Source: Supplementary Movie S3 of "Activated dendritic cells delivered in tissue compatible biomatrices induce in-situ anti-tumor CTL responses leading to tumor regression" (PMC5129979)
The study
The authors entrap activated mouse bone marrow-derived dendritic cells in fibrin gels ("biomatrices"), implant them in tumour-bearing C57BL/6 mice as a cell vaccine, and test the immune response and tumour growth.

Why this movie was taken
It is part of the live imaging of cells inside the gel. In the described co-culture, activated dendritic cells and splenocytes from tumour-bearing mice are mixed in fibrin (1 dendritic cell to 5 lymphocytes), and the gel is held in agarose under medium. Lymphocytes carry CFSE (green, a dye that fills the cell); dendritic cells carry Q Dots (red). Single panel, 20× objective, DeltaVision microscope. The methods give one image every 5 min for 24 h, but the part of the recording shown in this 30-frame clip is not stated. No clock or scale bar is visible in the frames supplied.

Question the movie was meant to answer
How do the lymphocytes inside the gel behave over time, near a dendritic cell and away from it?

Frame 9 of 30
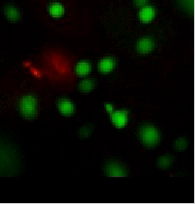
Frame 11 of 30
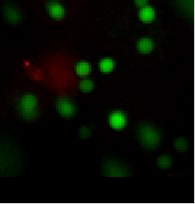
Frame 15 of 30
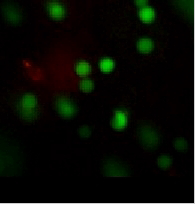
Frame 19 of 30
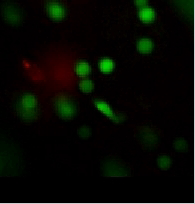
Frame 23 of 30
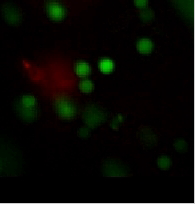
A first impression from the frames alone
The lymphocyte's early thin process marks the route it later takes twice. Seen: in frames 7-10 a thin, knob-ended process points from the motile lymphocyte toward the dendritic cell's side, and its tip stays almost still. The process is gone by frame 11. In frame 19 the spindle-shaped cell lies along nearly the same line, with its body where the knob had been. In frame 29 the body and tail again lie close to that line. Established: leukocytes in 3D matrices probe pores and prefer paths of least resistance. Inference: the early process may have found or widened a gap in the fibrin that the cell later reused. The notes treat the process only as a failed protrusion or tail, but it may be scouting. Matrix structure, not the dendritic cell, could then explain both the direction and the returns.

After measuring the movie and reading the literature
Early cell arm does not predict later route
A thin arm that one gel-trapped immune cell put out early did not clearly mark its later route: only 2 of 11 later body positions came within 25 degrees of the arm's direction, while part of the cell stayed near its starting spot.

What could not be tested comes first: the fibrin was not imaged, there is one focal plane, one cell and one process. So neither a gap in the gel nor an attachment of the cell can be shown.

A lymphocyte puts out a thin process in frames 7-10, and the first reader proposed that it scouted a gap used twice later. The pictures are real: process, near-still tip, spindle in frame 19, body with tail in frame 29, with about a pixel of drift at most. The alignment is weaker than it looked. From the starting spot the process points at about 127 degrees, the frame 19 body at 140, the frame 29 body at 148. The spindle overlaps the knob site; the frame 29 body misses it by half a cell. Only 2 of 11 later positions fall within 25 degrees, and 0 of 11 lie on the far side of the process; moving the assumed starting spot gives 1-3 of 11. A random direction does as well 24% of the time, or 47% among leftward directions. One measure favours the reader: the frame 29 long axis comes within 3-11 degrees of the tip bearing. Another goes the other way: the stalk's own axis is 97-119 degrees.

A simpler sequence is visible. In frame 6 nearly half the cell has lunged left; in frame 7 it has recoiled, leaving a stalk. The process is probably left over from that lunge. From frame 19 material remains near the start while the body swings through 140-193 degrees. A bright link joins the two in 6 of 11 frames and is absent in 5 of 11; the piece also wanders about 10 px. A stretched, still-attached rear is my preferred inference at 55%, but a shed piece or division remains possible.

That matters for the source paper. Fig. 5C shows frames 18-20 of this cell as division. The parts are about 2:1 in summed signal and the smaller one dwindles, which leans against division without settling it. The process and later swings are not reported there; Fig. S4 is only a velocity trace.

In s003 one lymphocyte returns to one spot on 4 of 4 visits within about 2 px beside a dendritic cell whose signal shifts: a better hint of a fixed pocket or contact, not of scouting. The nearest paper opened, PMC12307229, describes leukocytes choosing larger pores; PMC10150694 finds that early fluctuations do not set the turn. What is left as new is one more example of a familiar behaviour: real shape changes, unsupported route memory.

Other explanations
1. Process found or widened a fibrin gap reused later (first reader). For: excursions in f2, 4, 6, 7-10, 12 and 19-29 favour the left, the spindle crosses the knob site, and f29's axis is near the tip bearing at one threshold. Against: 2 of 11 near, 0 of 11 beyond; f29 body misses the knob site; a lunge toward 155 deg came before the thin process. About 10%. Needed test (matrix imaging) cannot be run.
2. Cell division or shedding of a piece. Authors show f18-20 as division (Fig. 5C). For: two bodies in f20 and no link in 5 of 11 frames; the piece has a bright peak. Against division: unequal summed signal in f20 (14,793 vs 7,552), home-region signal falls from 8,382 (f20) to 1,190 (f27) while a static cell loses about 4%, links reappear. Division about 15%, shed fragment about 20%, other about 10% (these share the question of the piece, and add to 100% with the 55% above). Needed test (nuclear label) cannot be run.
3. Pull toward the dendritic cell. For: mean red signal bears 127 deg, equal to the process. Against: all 11 later bearings lie to its left and the body does not reach it. Not separable from matrix bias with one cell.
4. Artefact. Copied poster frames and a focus shift at f10-11 are real, but do not create the process, spindle or tail.

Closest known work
Nearest opened: PMC12307229 (passages). Leukocytes use the nucleus to choose larger pores along a path of least resistance, and push to dilate tight ones transiently. Same: matrix gaps can steer a leukocyte. Differs: dendritic cells in other settings; path reuse after a withdrawn process not shown in the passages read.
PMC10150694 (opened, passages): neutrophil-like cells in forked channels commit late, early fluctuations do not set the turn, a retracting front usually completes retraction. Same: a lost front. Differs: channels; argues against early prediction.
PMC5614560 (opened, passages): neutrophil-like cells in collagen make pseudopods that help turning. Same: probing protrusions in a 3D gel. Differs: lamellar, fast imaging.
PMC4848558 (opened, passages): monocyte protrusions in collagen are reoriented and resorbed; cites long trailing ends in Rho-deficient macrophages. Same: changing protrusions, tails. Differs: cell type, matrix.
PMC7217284: tried, not available.
LEFT AS NEW: only one more example, in a lymphocyte in fibrin, of repeated excursions from one spot. Searches 17-20, 24, 25, 31, 32 returned no paper on a lymphocyte in fibrin reusing the line of an earlier process; a limited search.

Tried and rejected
Drift as cause of the match: rejected. Frame 1 as an earlier sighting: rejected, copy of f10. Knob loss by defocus alone: unlikely, no haze although a static peak drops 28%. Choice of starting spot: 12 tried, count stays 1-3 of 11. A fixed, always-joined tail: not upheld, link in only 6 of 11 frames and the piece wanders about 10 px; my earlier 'anchored' reading at 70% is lowered to 55%. Tip measure after f16 in a check: discarded, static neighbours contaminate it. Process bearing in s003: discarded, followed neighbouring signal; so process-to-route prediction is untested there. s003 drift reference in a check caught the frame border; redone in a check (references move about 1 px).

